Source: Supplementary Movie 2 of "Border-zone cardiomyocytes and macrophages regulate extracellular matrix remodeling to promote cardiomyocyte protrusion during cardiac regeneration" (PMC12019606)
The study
The authors injure the adult zebrafish ventricle with a liquid nitrogen-cooled probe (cryoinjury) and study heart muscle cells (cardiomyocytes) at the border of the injured, collagen-containing tissue.

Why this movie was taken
It is part of the basic description of cardiomyocyte protrusions in living tissue, with no experimental treatment beyond the injury. A 100 µm vibratome slice of a ventricle, 10 days after cryoinjury, is kept in culture and filmed by confocal microscopy with a 20× objective. Single grayscale panel: Tg(myl7:LIFEACT-GFP), which labels F-actin in cardiomyocytes; the field shows cortically located cardiomyocytes. IA = injured area. Yellow circles mark manually tracked protrusion ends (TrackMate); coloured lines are their tracks (colour code not stated). Yellow and blue text mark the start and end of two example tracks; (+) means net displacement into the injured area, (-) away from it. Drift was corrected. One frame every 15 min for 12 h; clock at top left. No scale bar.

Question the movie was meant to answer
Do the ends of cortical cardiomyocyte protrusions change position over 12 h, and if so how far and in which direction relative to the injured area?

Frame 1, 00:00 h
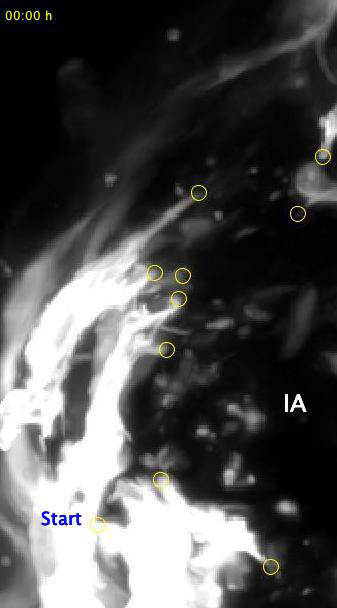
The border zone of a regenerating zebrafish ventricle is held here between surviving muscle and injured tissue. Adult cardiomyocytes normally lie in tightly coupled bundles, with most of their F-actin in sarcomeres. After cryoinjury kills part of the wall, a transient collagen-containing tissue fills the gap. In other zebrafish work, border cardiomyocytes by about 10 days partly dedifferentiate, divide and replace that tissue, which requires them to enter a matrix crowded with fibroblasts and immune cells, all unlabelled here. The movie asks whether their protrusion ends move over 12 h, and whether toward or away from the injury.

At the start, the cortical cardiomyocytes already have an uneven, protrusive edge. Myl7-driven LifeAct saturates in their dense, aligned bundles, hiding sarcomeres and individual cell boundaries, while the bundles taper into thinner actin-containing processes at the injured area. One long, straight process reaches well beyond its bundle; others are short or blunt. Ten ends are marked, including one in a cleft between muscle masses. The scattered dim bodies within the injured area could be cardiomyocyte remnants, debris taken up by phagocytes, or autofluorescent cells. One time point cannot show whether any protrusion is advancing, retracting or stable.

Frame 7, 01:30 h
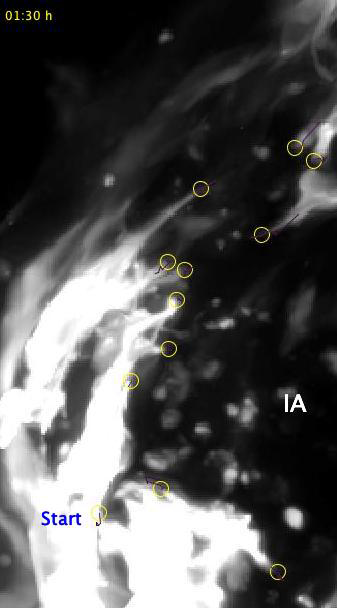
Individual protrusion ends already behave differently within the same border zone. The clearest extension comes from the separate muscle strand across the gap: its rounded bulge tapers into a thin process whose end jumps outward in the first 15 min, creeps further until 01:15, then slips back slightly. A second end on that strand, tracked from 00:45, also moves outward. A blunt end on the main bundle advances modestly and then stalls, while the long straight process ends close to where it began after a brief excursion. The cleft end stays nearly still until a small shift at 01:30.

The bundles barely change shape, so this is probably local actin remodelling and adhesion turnover at the ends rather than movement of whole cells. LifeAct alone cannot separate polymerisation from contraction.

Several dim bodies in the injured area reshape or shift between frames, favouring live cells, perhaps phagocytes carrying labelled debris, over inert remnants.

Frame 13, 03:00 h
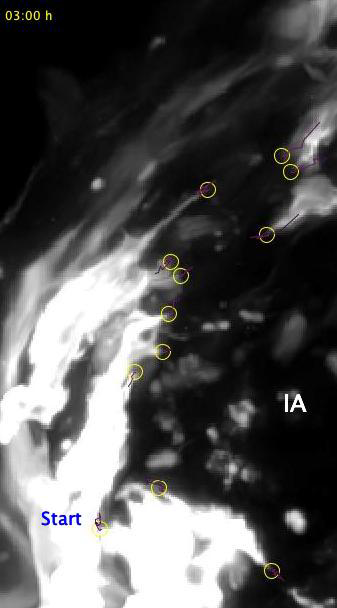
The border cardiomyocytes now extend and withdraw protrusions at the same time, and a new actin-rich process emerges on the dim outer strand near the cortical rim. A faint end there is marked once at 02:30, and by 02:45–03:00 a brightening LifeAct streak with a distinct tip lies along the strand's axis, which suggests actin assembly, although a process tilting into focus would look similar.

Across the gap, two ends keep moving outward: one jumps at 02:00 and creeps on, the other advances by 02:15 and then mostly holds, while the tapered process slips back slightly. On the main muscle, one bright bundle tip withdraws steadily after about 02:00 and its near neighbours retreat a little, while the end furthest back along the same bundle edge moves forward. The cleft end reverses its earlier shift, sinking back past its starting point by 02:30, then pausing.

Opposite movements in adjacent ends argue against residual drift or contraction of the whole slice. Locally balanced actin assembly, myosin pulling and adhesion release would probably produce this. The long straight process only wavers around one position, perhaps because its tip is anchored in matrix.

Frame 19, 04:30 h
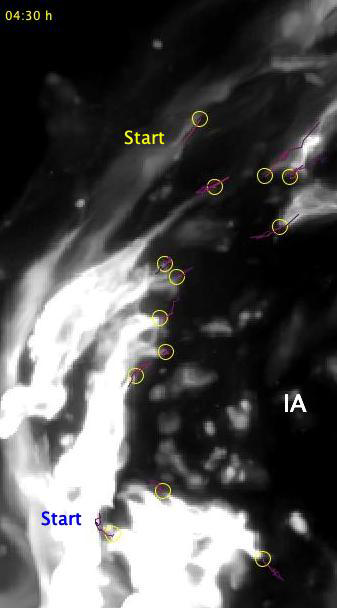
The border cardiomyocytes still extend and withdraw protrusions side by side, but some movements now last while others quickly reverse. The new process on the dim outer strand builds on its earlier start: its tip is brightest with LifeAct at 03:15, it reaches further by 04:00, when continuous tracking starts, and it then extends quickly along the strand's axis, perhaps guided by neighbouring fibres or matrix.

Across the gap, one end advances steadily after 03:30 while the tapered process below keeps shortening. On the main muscle, the bright bundle tip continues to withdraw, and the end furthest along the lower muscle mass also retreats. The cleft end resumes its retreat and moves steadily away from the injured area. The end furthest back on the bundle reaches out at 03:30 and is back by about 04:00. The long straight process does the same at 04:00, so firm anchoring of its tip now looks less likely. Such brief excursions suggest probing without lasting adhesion, though faint tips leave tracking or focus error possible.

In the injured area, a long, bent body replaces a compact one by 04:15, consistent with a live, motile cell.

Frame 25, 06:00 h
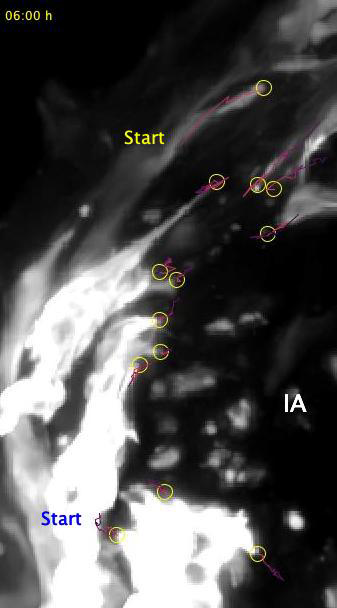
The cardiomyocyte process on the dim outer strand is now making the longest sustained extension so far. It surges at 04:45, slips back slightly, then advances again to 06:00. Its tip grows brighter with LifeAct from 05:15, and by 06:00 a continuous actin-rich process lies behind it. This suggests real actin-based extension, probably led by assembly at the tip, although a process tilting into focus could add to the brightening. Its path follows the cortical rim, consistent with guidance along existing tissue.

Across the gap, one end overshoots at 05:00 and partly withdraws, while its neighbour advances from 05:15 to 05:30 and then holds. The tapered process, shortening until 05:45, re-extends at 06:00, though its tip is faint.

On the main bundle, the bright tip's withdrawal has stopped, the end furthest back creeps forward, and a new unmarked spike persists on the flank from 05:15. The lower muscle's far end still retreats slightly. The bent body in the injured area becomes compact by 05:00, but a short bent piece lies apart beside it at 05:15, so two touching cells are as likely as one.

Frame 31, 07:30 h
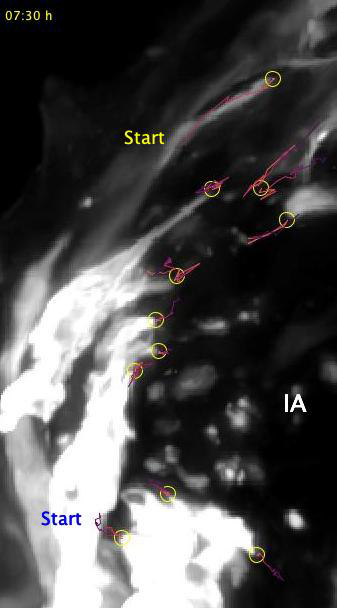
The cardiomyocytes across the gap now give up much of their earlier gain, showing that hours of extension need not produce lasting occupation of the injured tissue. Their tapered process reaches out again until 06:45, then loses about two thirds of its reach within 15 min and a little more by 07:30, leaving a blunter bulge. One upper end starts back at 07:00, withdraws far along its old path by 07:15, and is no longer marked at 07:30; its neighbour keeps its ground. Such abrupt loss probably reflects adhesion release followed by actomyosin recoil, although thin tips leaving focus could exaggerate it.

The outer-strand process holds, steps forward at 07:00 and holds again. On the main bundle, one end probes outward at 06:15 and returns by 06:30, the blunt end beside it slips slightly behind its 00:00 position by 07:00 and is unmarked at 07:30, and the end furthest back loses some ground.

Near the lower muscle, a body in the injured area repeatedly spreads and compacts, then forms two lobes joined by a thin bridge by 07:15, consistent with a motile cell or two touching cells.

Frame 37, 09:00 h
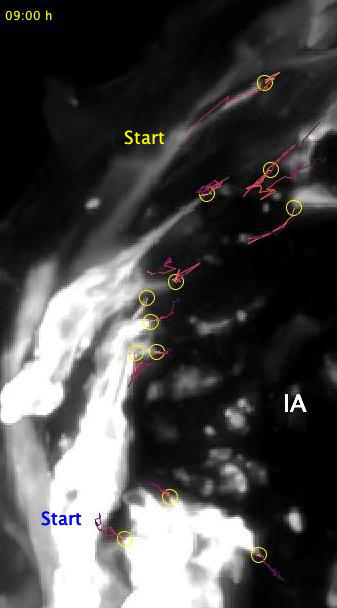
The border cardiomyocytes across the gap give up ground, while one bundle edge keeps sending out new protrusions. The tapered process retreats to about its starting level as its supporting bulge shrinks, and its neighbour probes outward at 08:00 before withdrawing clearly by 08:45. Loss of the bulge suggests that contraction or actin disassembly extends into the base, although defocus could contribute. The outer-strand process peaks at 08:15 and slips back.

On the main muscle, the end furthest back jumps forward at 08:00, creeps on along the bundle's flank, then holds. A newly marked end extends from 08:30 beside the bright tip. It grows across the narrow cleft toward the neighbouring bundle rather than straight into the injured area, so it may be seeking contact with other muscle. The unmarked flank spike fades by about 08:30. Ends on the lower muscle barely move.

The body near the lower muscle becomes one branched shape at 07:45 and compacts at 08:00. It separates into pieces by 08:30 and is gone by 09:00, while the granular cluster beside it grows. Its parts may have left the plane or joined that cluster, so a single motile cell is no longer the simplest reading.

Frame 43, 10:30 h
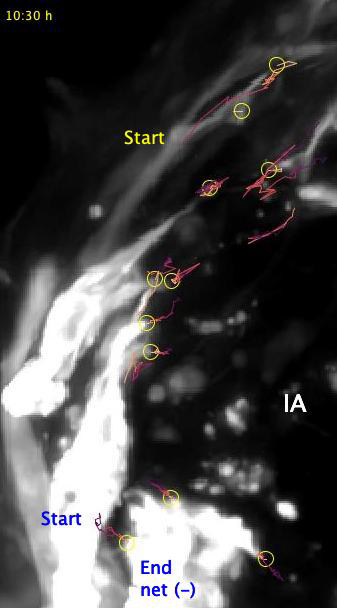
The border cardiomyocytes show their main contrast within one bundle edge: one end keeps building while a nearby end collapses. The recently marked end advances in steps from 09:15 to 10:15, with a continuous actin-rich process behind it, then slips back slightly. This thin process now spans the cleft, and its tip reaches the level of the blunt process on the neighbouring bundle, so it may be bridging two muscle bundles, although they could lie at different depths. Meanwhile the end furthest back withdraws steadily to about its starting level by 10:00, after which it is no longer marked. This fits assembly being favoured at one site while adhesions release at another, though one signal cannot show whether the two are linked.

The outer-strand process surges along the rim at 09:45–10:00, then partly retreats. A second end is marked behind it from 10:15, on a short branch beside its shaft.

The long process stays near one position. The cleft end's example track ends as net (-), so its retreat lasted hours. Across the gap, the collapsed tapered process is no longer marked.

Granular bodies in the injured area keep separating and regrouping, consistent with motile cells, perhaps debris-laden phagocytes.

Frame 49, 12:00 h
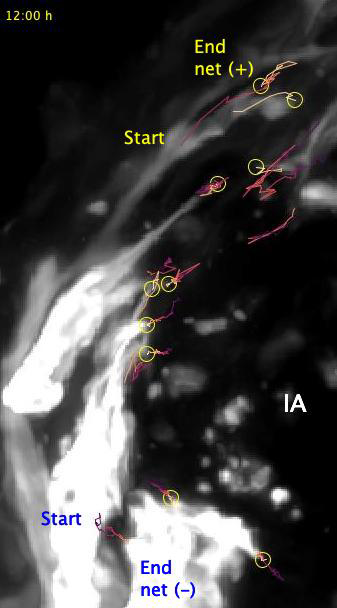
The border cardiomyocytes end the movie still remodelling, and extension again moves between neighbouring sites. On the outer strand, the leading end retreats from about 11:15 but finishes well beyond its start, hence its net (+). The newer end beside its shaft jumps forward by 10:45 and advances to 11:30. It ends clearly ahead of the retreating first end and about level with that end's 10:00 peak. The new branch is bright at its tip from 10:45 and carries a rounded swelling just behind the marked end from about 11:30, brightest at 11:45. The swelling appears continuous with the shaft, so actin gathering in the process itself is likelier than a separate cell, which remains possible.

On the main muscle, the recently built end slips back from 11:15, so that gain was also partly temporary, although the thin process still spans the cleft. The long process creeps forward within its earlier range, and the lower muscle's ends barely move. Across the gap, the remaining end steps outward at 11:00, then wavers.

Over 12 h, cortical protrusions clearly move, but in both directions and often reversibly. This suggests probing, with lasting advance probably depending on which adhesions hold. Whether cell bodies follow remains untested here.

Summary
Border cardiomyocytes extend thin actin-containing processes from dense bundles toward injured tissue. Their ends probably move by actin assembly, adhesion turnover and actomyosin pulling, though LifeAct shows only the actin. By 03:00, nearby ends were moving in opposite directions. Across the gap, one end advanced until about 05:00. The tapered process there collapsed after 06:45 and was back at about its starting level by 09:00.

The outer-strand process emerged between 02:30 and 03:15 and made the largest sustained gain, from 04:00 to 06:00, with further surges until 10:00. It then gave back nearly a third of its reach but finished well ahead of its start, and a branch beside its shaft advanced from 10:15 to 11:30. On the main muscle, the end furthest back rose and fell while a neighbour built out from 08:30 to 10:15 across the cleft between two bundles. The bright tip withdrew mainly between 02:00 and 04:30. The long straight process wavered, ending slightly forward. Cardiomyocytes therefore seem to probe continually, keeping only some of their gains.

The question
The ends of cortical protrusions do change position over 12 h, in both directions. The movie answers this clearly for movement and partly for distance and direction. Comparing each track's first and last marks, the outer-strand end, net (+), moved furthest, slightly more than the long process's visible length and mostly along the rim. Relative to that distance, the surviving end across the gap and the outer-strand branch moved about two thirds as far outward, and the long process about one fifth. The recently built end moved about three tenths as far, but largely toward the neighbouring bundle. The bright tip lost about two fifths and the cleft end, net (-), about one third; the lower muscle's ends and other dense-bundle ends lost a fifth or less. Without a scale bar I cannot give micrometres. Lost tracks, faint tips and one slice prevent a population estimate.

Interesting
First, the largest gain occurs on the slender, dim outer strand, while most tracked ends on dense bundles finish slightly back. Less sarcomere-rich cells may advance more readily. Confidence is low, because brightness also depends on depth and cell overlap. Test: track ends with sarcomere and dedifferentiation reporters across many slices.

Second, neighbouring ends on one bundle trade roles: one builds from 08:30 to 10:15 while another collapses after 09:00. The builder crosses a cleft toward the next bundle, so some protrusions may serve to reconnect muscle rather than invade the injury. I am confident of the timing, but not of a link between the ends or of real contact. Test: label cells mosaically to learn whether the ends share a cell, stain cell junctions where the bundles meet, then laser-cut one end and watch the other.

Third, bodies in the injured area repeatedly reshape; one breaks into pieces and is gone by 09:00 as a neighbouring granular cluster grows. They could be phagocytes carrying cardiomyocyte debris, detached cardiomyocytes or autofluorescent cells. In the same paper's macrophage movie, 41–51% of bright cardiomyocyte-membrane signal overlaps macrophages covering only 7–9% of the field, which supports debris uptake, though signal overlap in depth or bleed-through could contribute. I am fairly confident some bodies are motile, but unsure of their identity here. Test: image LifeAct slices with a macrophage reporter in a separable colour, include GFP-negative slices, and deplete macrophages to see whether protrusions change.

